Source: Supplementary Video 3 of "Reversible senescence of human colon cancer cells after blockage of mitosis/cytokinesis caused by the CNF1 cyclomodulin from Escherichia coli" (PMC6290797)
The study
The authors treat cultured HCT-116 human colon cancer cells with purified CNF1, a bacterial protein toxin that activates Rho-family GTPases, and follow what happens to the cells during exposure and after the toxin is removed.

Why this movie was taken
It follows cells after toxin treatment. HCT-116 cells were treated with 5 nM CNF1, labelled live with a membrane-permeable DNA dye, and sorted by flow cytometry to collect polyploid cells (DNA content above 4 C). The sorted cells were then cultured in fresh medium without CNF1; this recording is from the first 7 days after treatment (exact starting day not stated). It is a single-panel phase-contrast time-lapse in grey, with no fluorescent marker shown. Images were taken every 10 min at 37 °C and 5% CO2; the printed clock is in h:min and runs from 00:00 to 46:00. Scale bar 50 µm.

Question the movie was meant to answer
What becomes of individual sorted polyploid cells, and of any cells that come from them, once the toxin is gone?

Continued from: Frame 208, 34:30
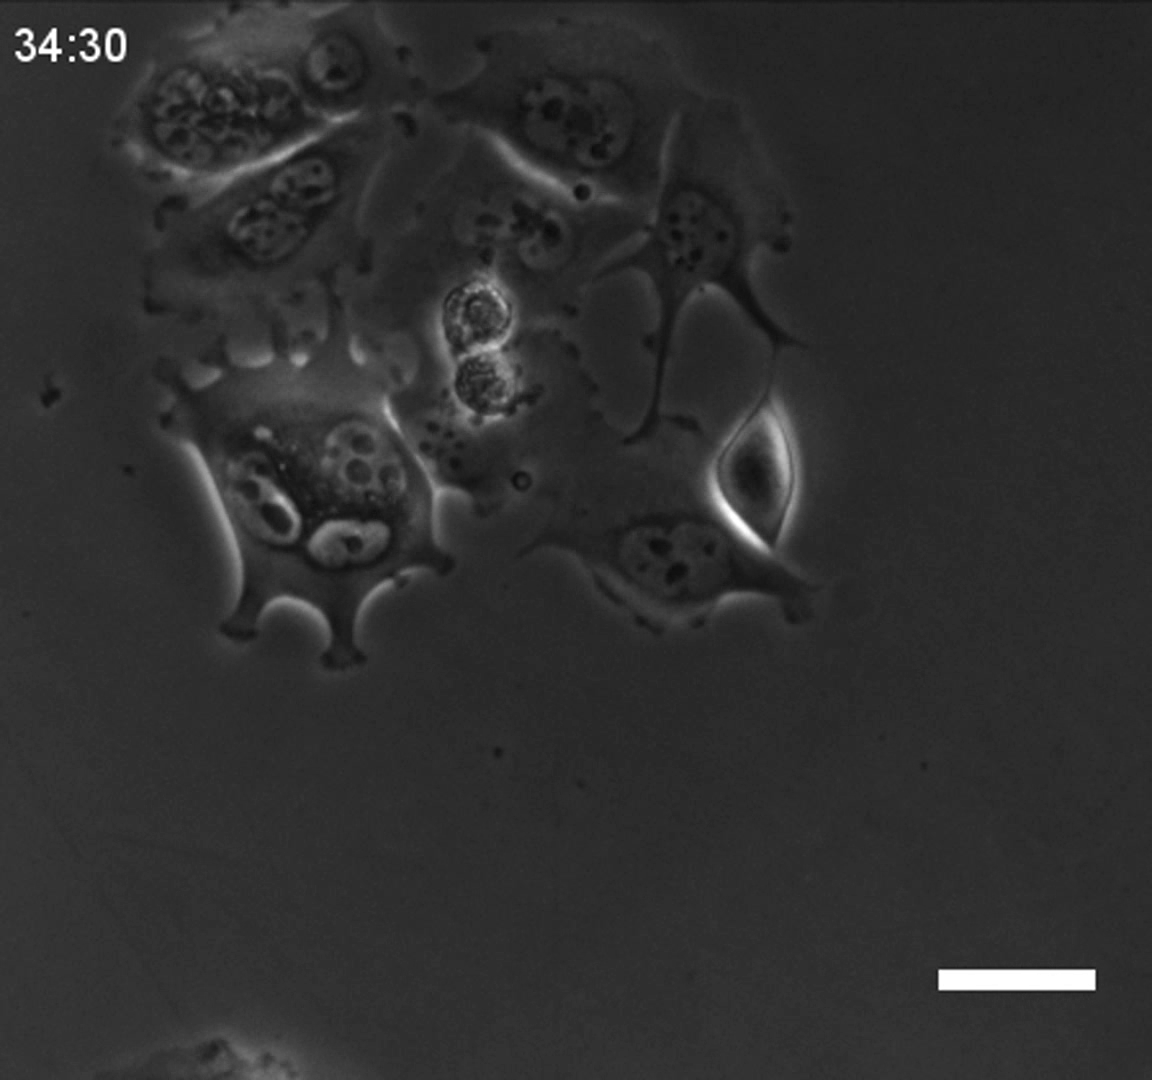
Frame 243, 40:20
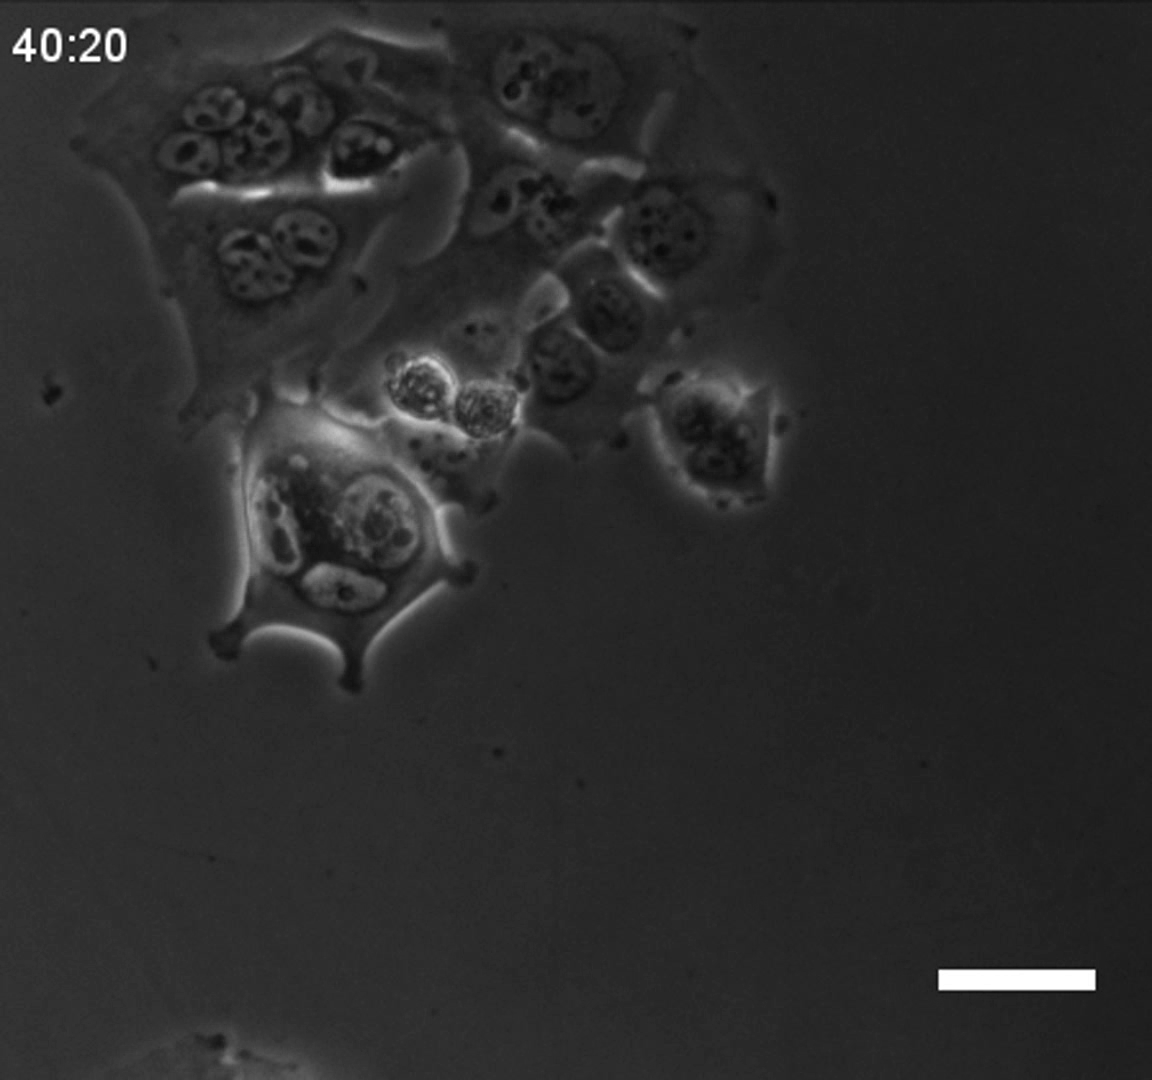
Both daughters of the diamond-shaped cell divide, while the multinucleate giant does not. The first was indeed entering mitosis: it is a smooth sphere by 34:50 and two touching spheres by 36:00, about 29.5 h after it formed. One product flattens first, and by 40:20 a single outline encloses two nuclear profiles with no border yet visible, so overlap and furrow regression both remain possible.

Its sister, the lower flat cell, retracts from 37:40, rounds beside the refractile bodies into a sphere about 26 µm wide by 38:00–38:20 and furrows by 38:40, some 32 h after it formed. By 40:20 two flat cells sit there, each with one nucleus and a border between them, fitting bipolar division with cytokinesis probably completed. The binucleate founder has thus passed through two rounds of two-way division.

The crowded-nuclei cell now shows well-separated nuclei, and its straight border persists after some 14 h. From 35:20 a curved bright edge encloses one nucleus beside that border, with a phase-bright droplet. By 40:20 this has slid clear as a compact small cell, probably one that had lain over or under its neighbour, perhaps a third product of the earlier lobed division; budding off would look similar. The giant draws in its scalloped margin but keeps interphase nuclei, and the two refractile bodies shift without spreading.

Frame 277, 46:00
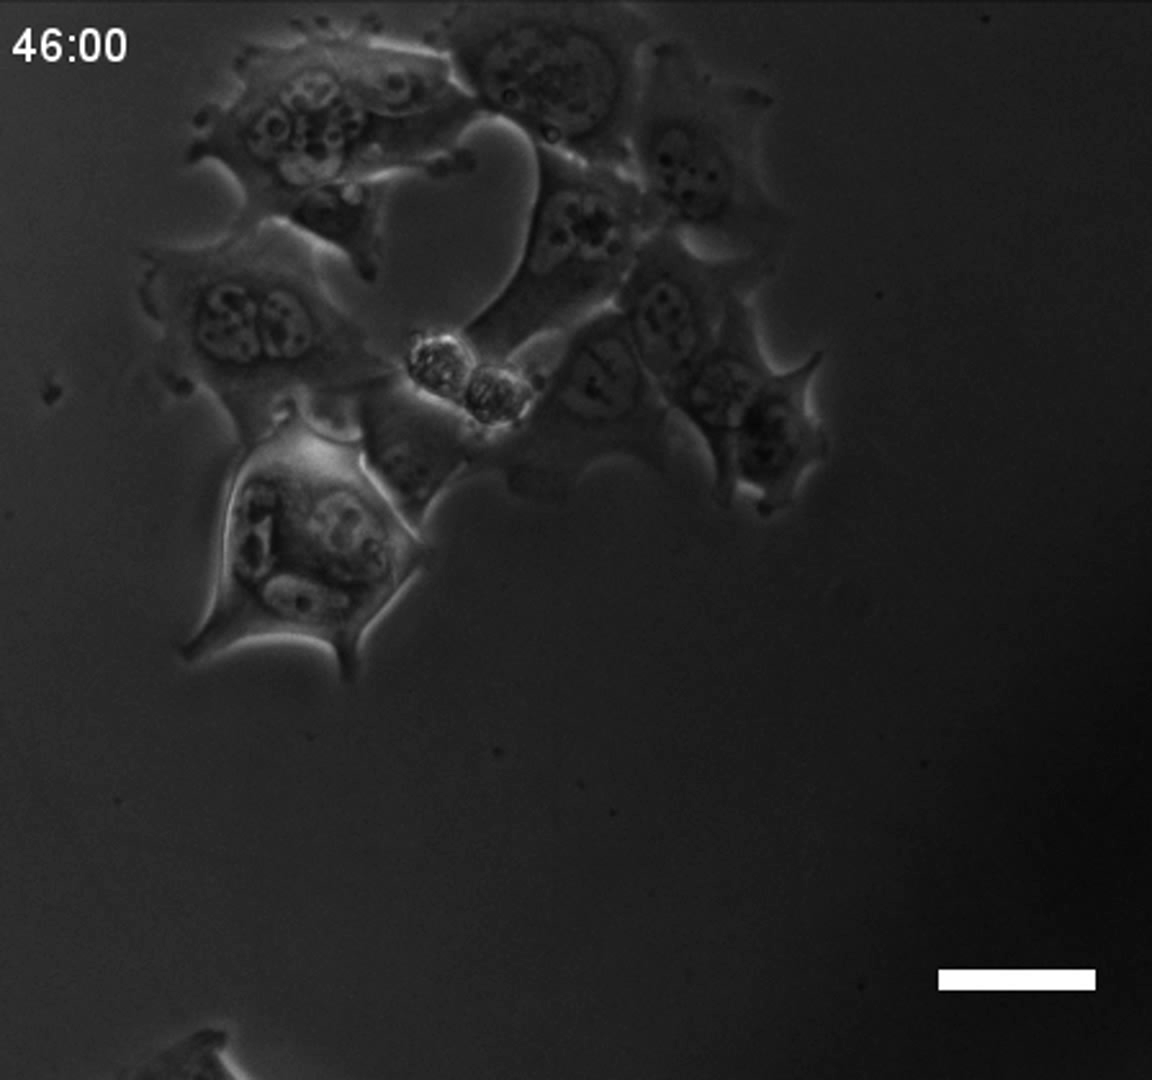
The tripolar division's descendants now begin to pull apart, with no new mitosis apparent. The two-nucleus cell and the crowded-nuclei cell keep their border until about 45:00, then a notch opens at its outer end from 45:20 while the inner gap widens along smooth, tension-shaped arcs, leaving only a narrow neck at 46:00. This is the best evidence so far that they are separate multinucleate cells, although a fine bridge could persist. The dark body between them develops a pointed tail, supporting a small separate cell. A fine curved edge runs beside the upper single nucleus from about 42:00 to 45:40, so this nucleus more likely belongs to an overlapping cell than to the crowded-nuclei cytoplasm, though fusion is not excluded.

In the diamond-shaped cell's lineage, a border becomes visible between the two nuclei from 40:40 and persists as they spread, so the first daughter's division gave two mononucleate cells that had been overlapping, not one binucleate cell.

The giant stays in multinucleate interphase. Over 46 h, the large mononucleate cell and its offspring divided irregularly and the binucleate cell's lineage divided in twos, whereas this giant never divided; permanent arrest and a very slow cycle remain indistinguishable. The two refractile bodies never respread.

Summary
CNF1 activates Rho GTPases and can make cells polyploid. Without toxin, these HCT-116 cells followed three courses: division, prolonged interphase or apparent death.

The large mononucleate cell rounded at 05:50 and split into three by 06:30–06:50, probably on a multipolar spindle. Two of its offspring lost their border between 08:50 and 09:10 and shared one cytoplasm. Both resulting cells entered mitosis at 20:30–21:40. The joined one became a three-lobed mass from 22:40 and re-spread from 25:10 as multinucleate cytoplasm divided by a border, which began to open after 45:00. A small nucleated cell slid out beside that border by 40:20. The smaller offspring split at 21:30, but its cleft disappeared by 22:30.

A binucleate, diamond-shaped cell instead divided in two at 06:20, and both mononucleate daughters divided again, by 36:00 and 38:40. Another cluster cell divided at 04:40–05:00; one daughter stayed round and beaded, then re-adhered after 14:00. The multinucleate giant ruffled and contracted but never rounded for mitosis. Two rounded cells blebbed, became refractile and never re-spread. A second binucleate cell crawled out of the field after 28:40.

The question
The movie answers partly. Toxin removal lets at least two probably polyploid cells divide, by different routes. The mononucleate giant at 00:00 is three cells at 06:50–07:30; its descendants cycle again at 21:40, but their cytokinesis is irregular and multinucleation returns (11:10, 17:40, 27:10). The binucleate cell gives mononucleate daughters (17:40) and, by 40:20–46:00, four smaller mononucleate cells. Nuclei per cell fall along this route, but a bipolar division of two pooled nuclei can leave near-tetraploid daughters (PMC5355243), so this need not restore diploidy. The other giant keeps several nuclei from 00:00 to 46:00, a prolonged interphase with permanent arrest unproven. Two cells probably die. The smaller dividing cells rounded to about 23–27 µm, against roughly 16–17 µm for a few rounded cells in the study's untreated control movie, so they too were probably polyploid. Phase contrast shows neither DNA content nor spindles, so ploidy reduction and aneuploidy remain unknown. A few cells over 46 h give no frequencies or long-term survival.

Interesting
First, three-way partitioning was followed by rejoining of two products. This could pool missegregated chromosomes and sustain polyploidy. I am fairly confident, since the joined cell later rounded as one, but regression and fusion through a bridge look alike. Labelled histone, tubulin and membrane would separate them.

Second, the tripolar products re-entered mitosis about 14–15 h after they formed, whereas the two sisters of the binucleate cell rounded after about 28 and 31 h. Large cells might pass a G1 size checkpoint sooner, or the slower lineage might carry damage; similar sister times suggest something inherited. The timings are clear, but the sample is tiny. FUCCI reporters with many tracked lineages would test this.

Third, the multinucleate giant stayed motile without mitosis for 46 h. In other work, HCT-116 cells made tetraploid by failed cytokinesis usually enter the next cycle, and about half arrest shortly after the second tetraploid mitosis (PMC8881269). The giant could have arrested in this way through p53–p21 after earlier aberrant divisions, although a slow cycle is equally possible. My confidence in the mechanism is low. EdU labelling, p21 staining and p53-null HCT-116 cells would test it.

